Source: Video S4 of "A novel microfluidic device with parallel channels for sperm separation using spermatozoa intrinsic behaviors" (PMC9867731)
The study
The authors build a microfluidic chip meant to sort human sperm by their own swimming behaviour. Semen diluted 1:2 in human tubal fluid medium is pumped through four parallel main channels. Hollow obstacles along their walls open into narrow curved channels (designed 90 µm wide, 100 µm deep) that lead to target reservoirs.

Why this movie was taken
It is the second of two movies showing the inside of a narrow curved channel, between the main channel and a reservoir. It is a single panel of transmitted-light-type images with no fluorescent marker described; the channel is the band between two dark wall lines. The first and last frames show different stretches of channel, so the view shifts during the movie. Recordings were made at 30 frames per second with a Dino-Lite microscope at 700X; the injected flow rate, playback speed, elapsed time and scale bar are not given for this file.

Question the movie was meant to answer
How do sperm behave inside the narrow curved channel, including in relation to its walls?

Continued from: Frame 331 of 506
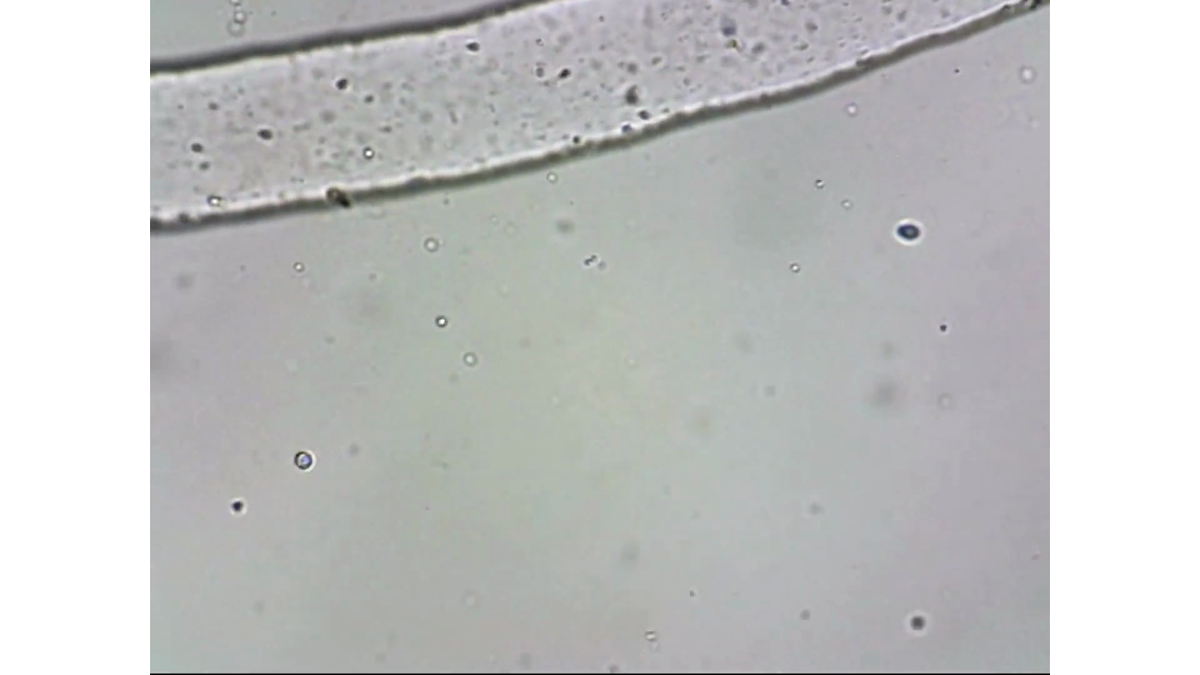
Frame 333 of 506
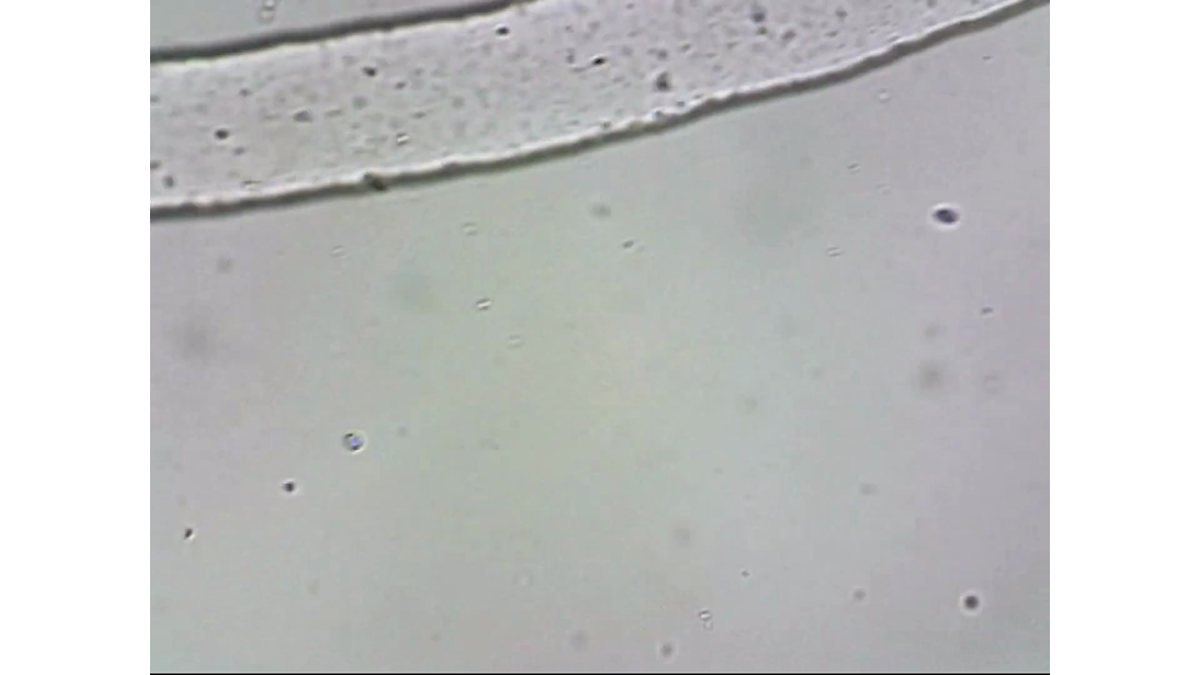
Most cells and debris hold their places along the channel over these two frames, as expected: in about a fifteenth of a second at real-time playback, even a sperm swimming at 50 µm/s would advance only about 3 µm. The view jumps, carrying the wall notch, the ringed bodies in the lumen and the marks outside the channel together. The ringed bodies look like paired lines only because of motion blur, not because cells changed shape.

One dark body in mid-lumen may be a swimming sperm. It lags an immediate neighbour and slips about 6 µm along the channel, away from the notch. That would be roughly 90 µm/s, fast for a human sperm, but the jump distorts positions, so both the movement and the speed are tentative.

The bodies appearing at the trailing end were brought in by the shifted view and are not arrivals. Nothing here extends or weakens the earlier wall-following track.

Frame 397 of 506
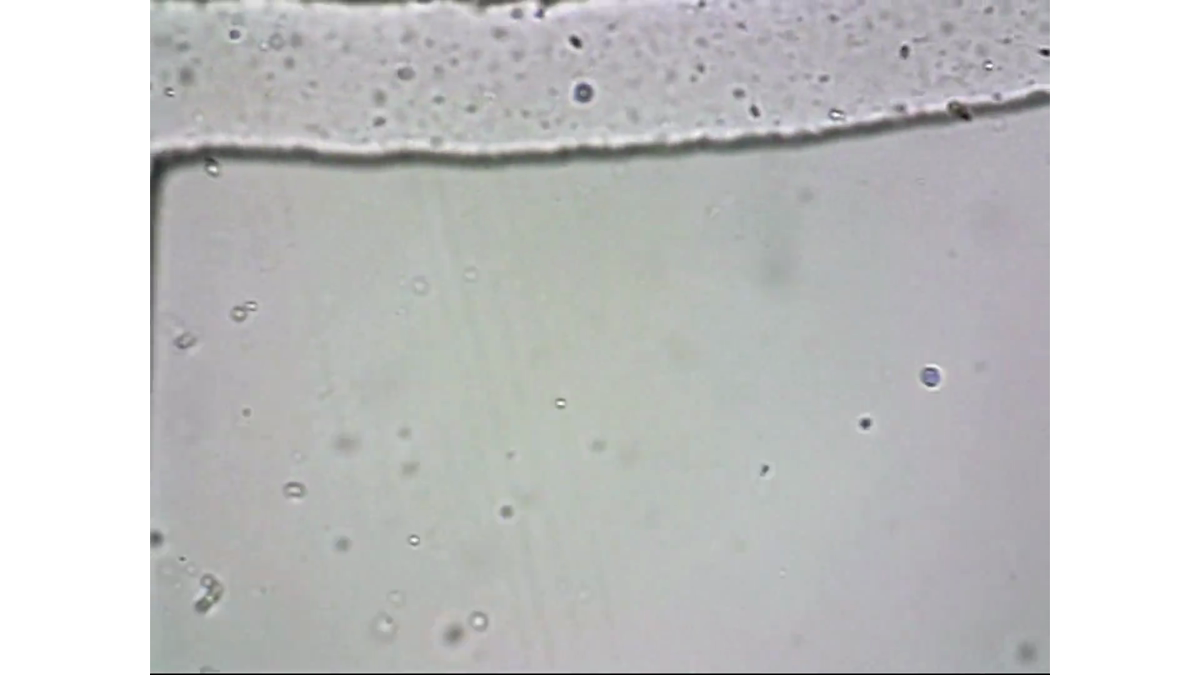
Sperm swim both ways along the spiked wall, and this is the main traffic here. The fast cell running toward the spike stays on that wall until at least frame 367, at over 100 µm/s at real-time playback. Others on the same wall go forward at about 85 and 55 µm/s, one continuing toward the end of the wall, while another comes back at about 55 µm/s. Slower cells creep both ways at 15-30 µm/s.

In mid-channel one small dark body runs toward the wall notch, covering about 30 µm in the first 21 frames, or roughly 45-55 µm/s, and keeps some 40-45 µm from the spiked wall. Another leaves the notch area the opposite way at 50-60 µm/s and drifts deeper into the lumen. It may be the body that seemed to slip in the last note; if so, the earlier 90 µm/s was too high.

A large ringed body, a bright body on the spiked wall and a dark pair nearby hold station. Sitting at a wall is therefore not wall-following, and the passing followers are distinct from these.

The view now reaches a sharp corner where the spiked wall ends, probably the channel mouth. Whether it opens to the reservoir or main channel is unclear, and no sperm is seen passing through it.

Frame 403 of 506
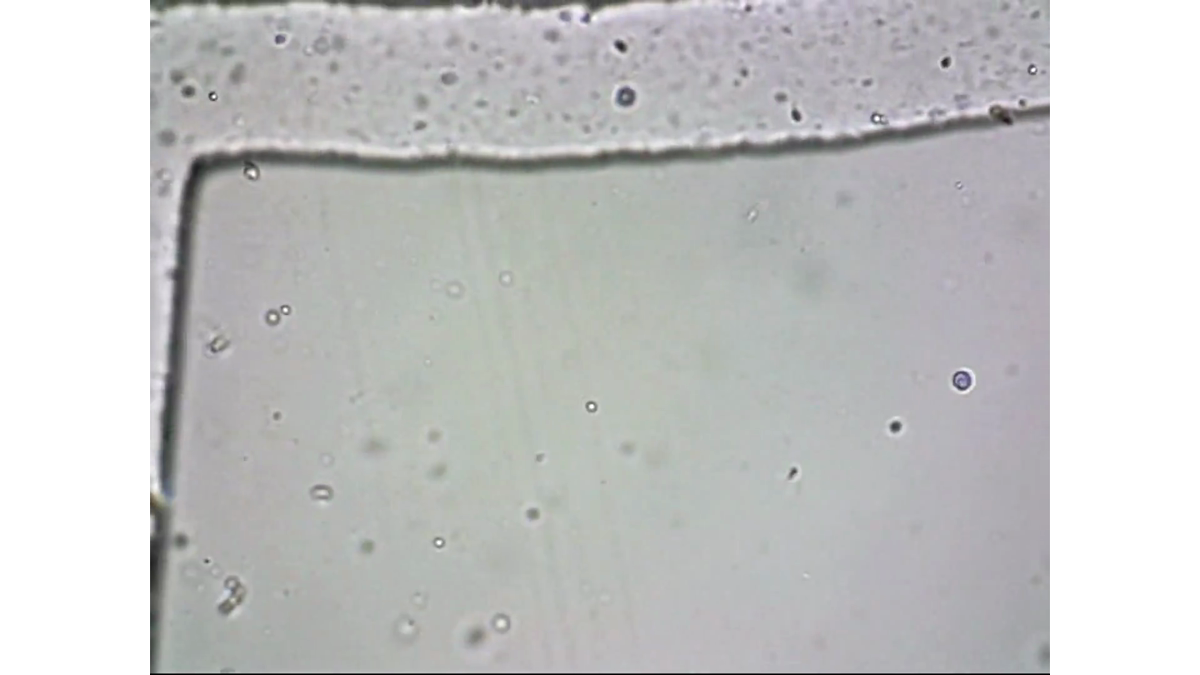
At least three small bodies, probably sperm, run along the spiked wall toward the corner. They began before this interval and keep within about 8 µm of the wall, at roughly 70-80 µm/s at real-time playback, so each gains about 15 µm in 0.2 s. A single interval this short would not establish the motion; their unbroken earlier approach does.

The large ringed body, the bright body at the wall and several dark bodies keep their places relative to the wall and chip marks when the view jumps, then stay put, and behave as immotile cells or debris. Their stillness gives no sign of strong flow where they sit.

One dark, compact body in mid-lumen may shift about 4-5 µm toward the formerly spiked wall. That would be only 20-25 µm/s, and it could be slow swimming or drift, but the jump makes it tentative.

The lumen now appears to continue around the corner into space along the side wall, which strengthens the reading of a channel mouth. Bodies there were revealed, not seen arriving.

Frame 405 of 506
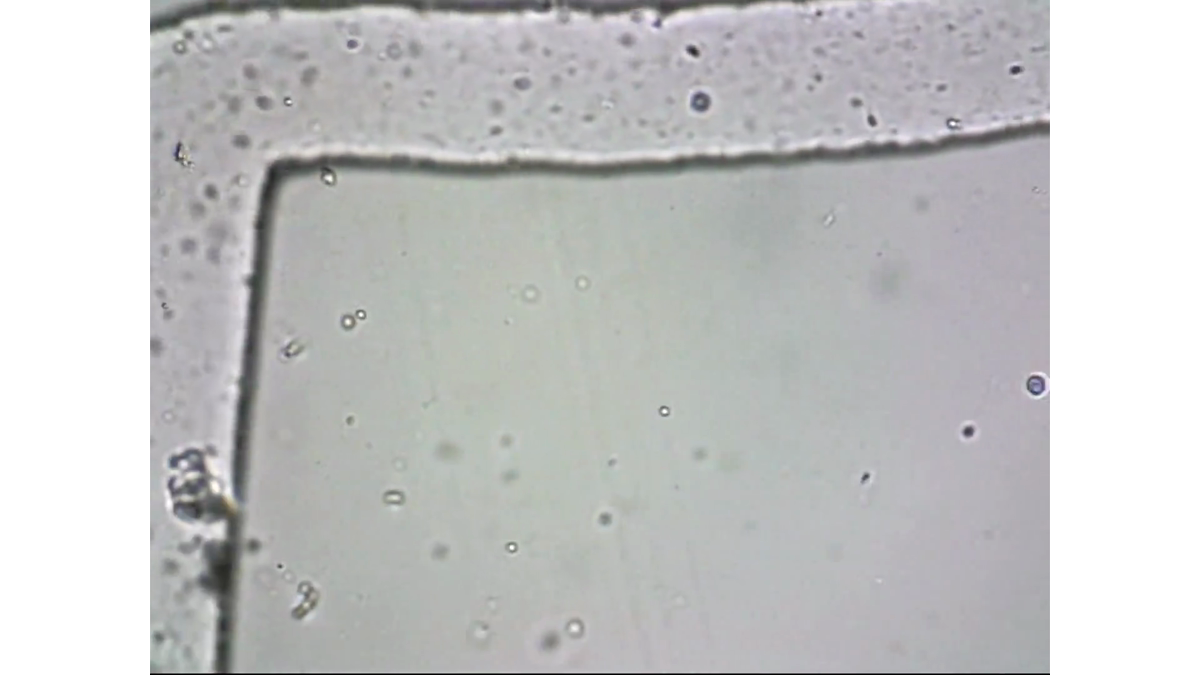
Most cells and debris around the corner stay where they are, as expected for only about 0.07 s at real-time playback; the large ringed body and nearby dark bodies move only with the view.

One compact dark body in mid-lumen, probably the one that seemed to shift in the last note, may creep another 2-4 µm toward the corner-side wall. The repeated direction makes slow-to-moderate sperm swimming a little more likely, but with the view moving it remains close to the measurement limit.

A clump of several rounded bodies, roughly 25 by 45 µm, now lies against the side wall past the corner. It is far larger than a sperm head and is probably aggregated cells or debris snagged on a wall defect. It was revealed rather than formed here, and no sperm is seen meeting it.

The opposite wall also begins to curve around with the lumen, so this may be a bend in the channel, making my earlier reading of a mouth less secure.

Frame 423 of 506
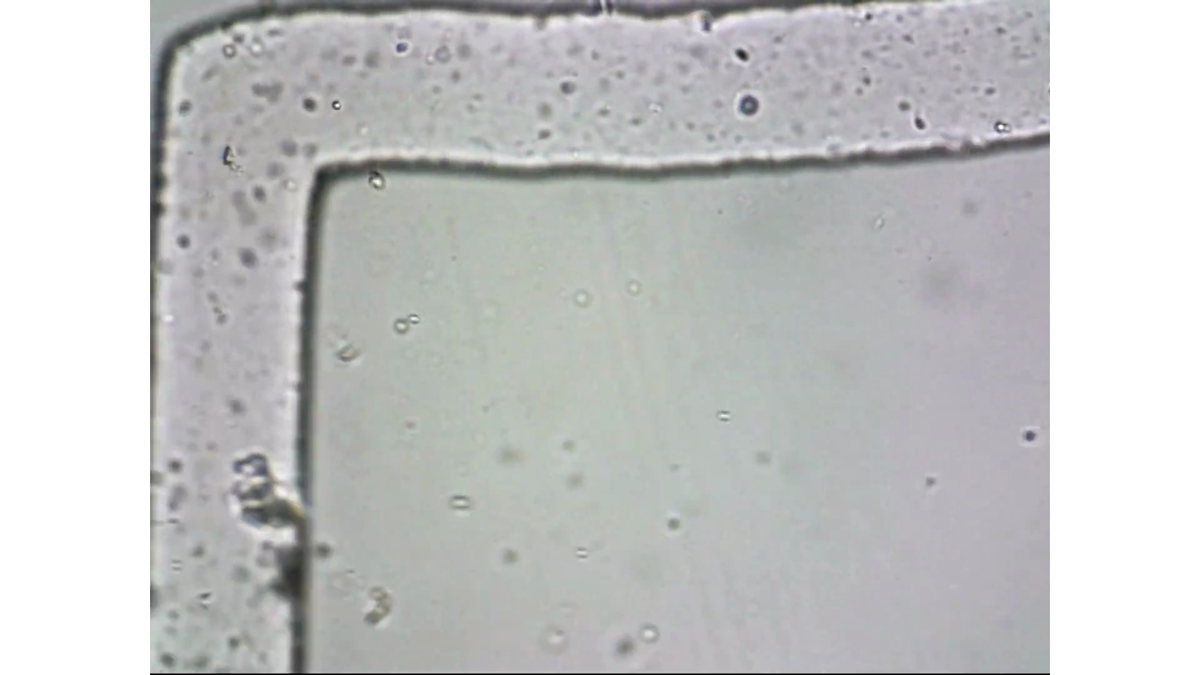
A sperm that followed the spiked wall shoots off at the corner instead of turning with it. This small dark body reached the inner corner of the bend near frame 406 and carries straight on into the arm beyond, crossing about 35 µm of lumen in 17 frames, or 60-70 µm/s at real-time playback. In other microchannels sperm likewise lose a wall that turns away too sharply for their swimming path. Two more cells run along that wall toward the corner behind it, at about 70-80 µm/s, with a slower one ahead of them.

A soft, dark body just past the bend also moves away from the corner, covering about 40 µm at 65-70 µm/s, and ends some 30 µm short of the clump. Its blurred outline suggests it swims above or below the focal plane. Along the inner wall of this arm, however, another small body swims the opposite way, toward the corner, at about 60 µm/s. Opposite courses favour flagellar propulsion over a current, though no tail is resolved.

A glinting body, a speckled cluster and the clump stay fixed. The clump reaches about 40 µm into the lumen, a possible partial obstacle.

Both walls now continue around the corner at similar spacing, so this is a bend; my earlier "channel mouth" was wrong.

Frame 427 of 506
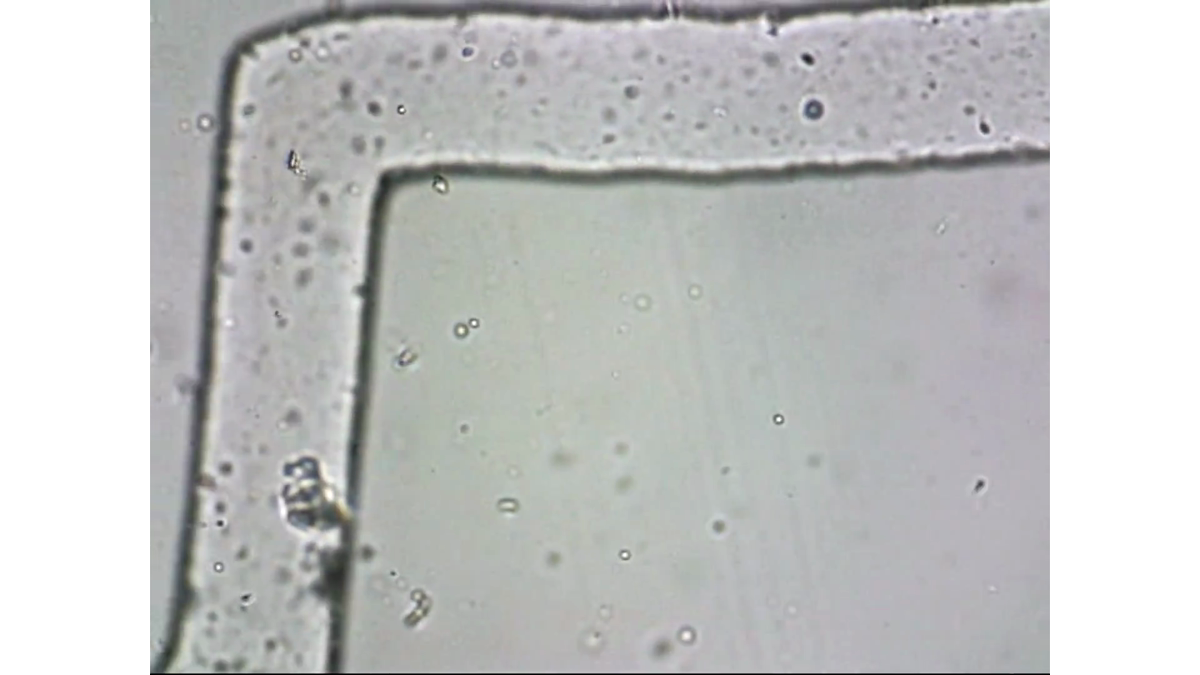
The sperm that left the inner corner keeps crossing the arm beyond the bend toward its outer wall, gaining several µm in these four frames. Having lost the wall, it goes nearly straight, as a swimmer without a guiding surface would.

The soft, dark body nearer the clump probably keeps travelling toward it, but more slowly. It gains only about 4 µm in four frames, roughly 30 µm/s at real-time playback, less than half its earlier speed. It is still more than 20 µm short, so contact cannot explain the change; so short a track may mislead, or the cell may be swimming partly in depth.

Nearer the corner, another soft body probably shifts about 10 µm the same way. Their identities are uncertain because blurred bodies overlap there, but the glinting body and speckled cluster hold station.

These bodies share a direction, and cells stuck to one surface cannot rule out flow at another depth of a channel designed 100 µm deep. The cell seen swimming toward the corner along the inner wall of this arm makes a shared current less likely, though not excluded.

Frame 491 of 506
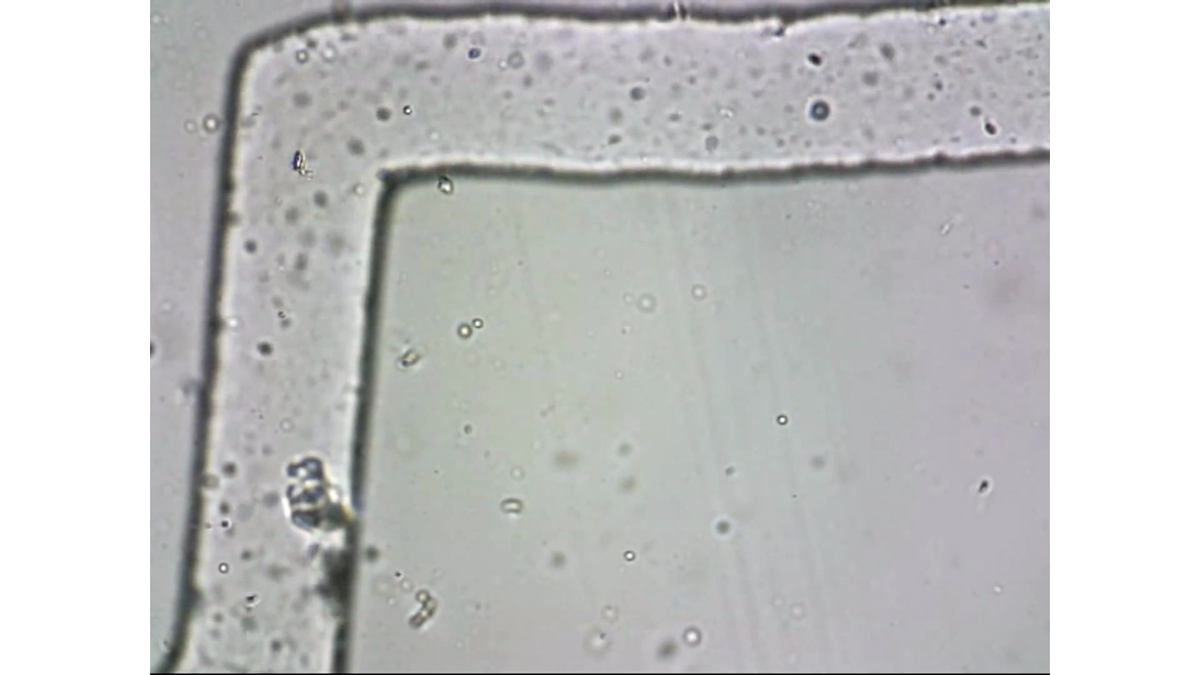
With the view almost still, the bend shows sperm following walls both ways and flying off the corner. One small dark body runs along the inner (formerly spiked) wall of the first arm at about 70 µm/s at real-time playback, leaves at the corner near frame 458 and continues into the lumen of the second arm. Another comes the opposite way, up the inner wall of the second arm, overshoots the corner in a straight line and crosses the first arm, reaching its far wall near frame 490. The earlier corner leaver reaches the outer wall by about frame 447. A sharp corner thus sends followers from one wall to the opposite one.

On the outer wall of the second arm one cell swims toward the bend at about 50 µm/s while others on it swim away. In the first arm the outer wall also carries cells both ways, at up to about 90 µm/s. A soft body that began near the corner covers about 100 µm at 60 µm/s and reaches the outer wall by frame 475. Another, at only about 25 µm/s, leaves that wall's neighbourhood and sharpens as it comes into focus.

The soft body approaching the clump reaches its edge near frame 438 and is lost there. A similar one appears at its far side near frame 457, perhaps the same cell passing at another depth. The clump itself stays anchored.

Two-way courses in both arms argue against a current as the main motor; no tails are resolved.

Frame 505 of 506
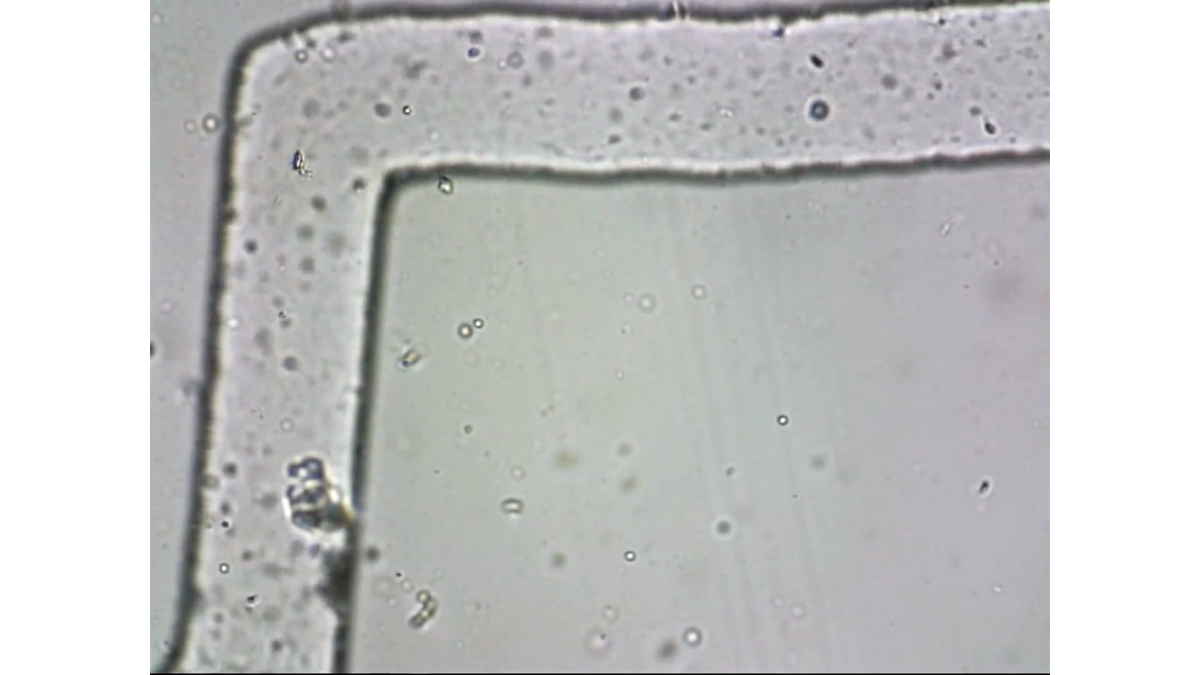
A wall-following sperm leaves the inner corner of the bend instead of turning with the wall. Over the last hundred frames this small dark body crept about 90 µm along the first arm's inner wall. It now emerges from the corner, passes a fixed bright body and travels about 15 µm into the lumen in 14 frames, or 30-35 µm/s at real-time playback, on a course that extends that wall's line. In other microchannels, sperm following a wall overshoot sharp corners like this; here slow and fast followers both do so.

In the arm beyond, the darker sperm from the last note turns from near the outer wall toward mid-lumen at 35-40 µm/s. A softer body, likely another sperm, crosses to the outer wall, covering 40-50 µm at nearly 90 µm/s. On that wall one cell still swims toward the bend at about 50 µm/s while others go away from it, so the cells do not share one direction and a current is not needed to explain them. The anchored clump and most neighbours hold station.

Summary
Human sperm propel themselves when dynein motors bend the flagellum; because viscosity dominates, a cell that stops beating moves only with the fluid. The channel holds many swimmers among stationary bodies, likely immotile or stuck cells, debris and surface defects. Times assume real-time playback, and distances assume a 90 µm channel width.

From the first seconds (frames 1-129) small bodies travel along both walls in both directions, at about 20-85 µm/s, and some cross the lumen. The same pattern lasts through the curve (frames 129-397). About 160 tracks of roughly 20 µm or more could be followed over the movie; some are pieces of one cell's path. About 65% spent most of their length within some 8 µm of a wall, a strip making up only about a fifth of the channel's width. Typical speed was about 30 µm/s, mostly 15-85 µm/s. About 56% went in the direction the view travelled and 44% the other way, so one shared current cannot explain them. No such movement appeared in the chip outside the channel.

From 13.5 to 16.8 s (frames 405-505), at a sharp bend, at least four wall-followers left the inner corner and carried on into the lumen. The camera travelled along the channel, so differences between stretches are not accumulation over time. No tails were resolved.

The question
Inside the narrow channel, sperm mostly swim along its walls, both ways, which supports boundary-following. The longest run hugged the spiked wall for over 300 µm (frames 280-367) at about 110 µm/s; another covered about 140 µm the other way (frames 278-339), and followers met and passed without stopping (frame 228). Guidance is not permanent. Cells left straight or gently curved wall (near frames 237 and 300), and at the sharp corner followers overshot, three from the first arm and one from the second; at least two were seen crossing to the opposite wall (frames 406-447 and 456-490). Others swam through mid-lumen until they met a wall (frames 178-193 and 423-475). The two-way traffic means the walls guide the path but do not set a direction toward the reservoir. Swimming depth, the flow rate and arrival at a reservoir are not shown, and faint or out-of-focus swimmers in the lumen may be undercounted.

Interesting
First, the traffic is nearly balanced in both directions. Flow here may be too weak to orient sperm upstream, so cells may reach the reservoir by wandering along walls rather than by a directed march. At high density in straight channels, sperm sort into lanes by direction (PMC7299960); the counts here are too small to test that. Passive beads and immobilised sperm, tracked at several depths, would separate current from swimming.

Second, a sharp inner corner strips followers from the wall, while the gentle curve mostly keeps them. Slow and fast cells both overshot. I am fairly confident of the overshoot, less of its efficiency. Comparing corners of different radius, and entry from each arm, would show whether corners slow or bias transport.

Third, rounded bodies perhaps 10 µm or more across, and an anchored clump reaching about 40 µm into the lumen, sit inside the channel. They could be leukocytes or immature germ cells that entered passively, which would lower sorting purity. The clump's presence is clear, but its identity is a guess, since ringed bodies also lie outside the channel. Leukocyte and DNA staining, with a semen-free chip as control, would tell.

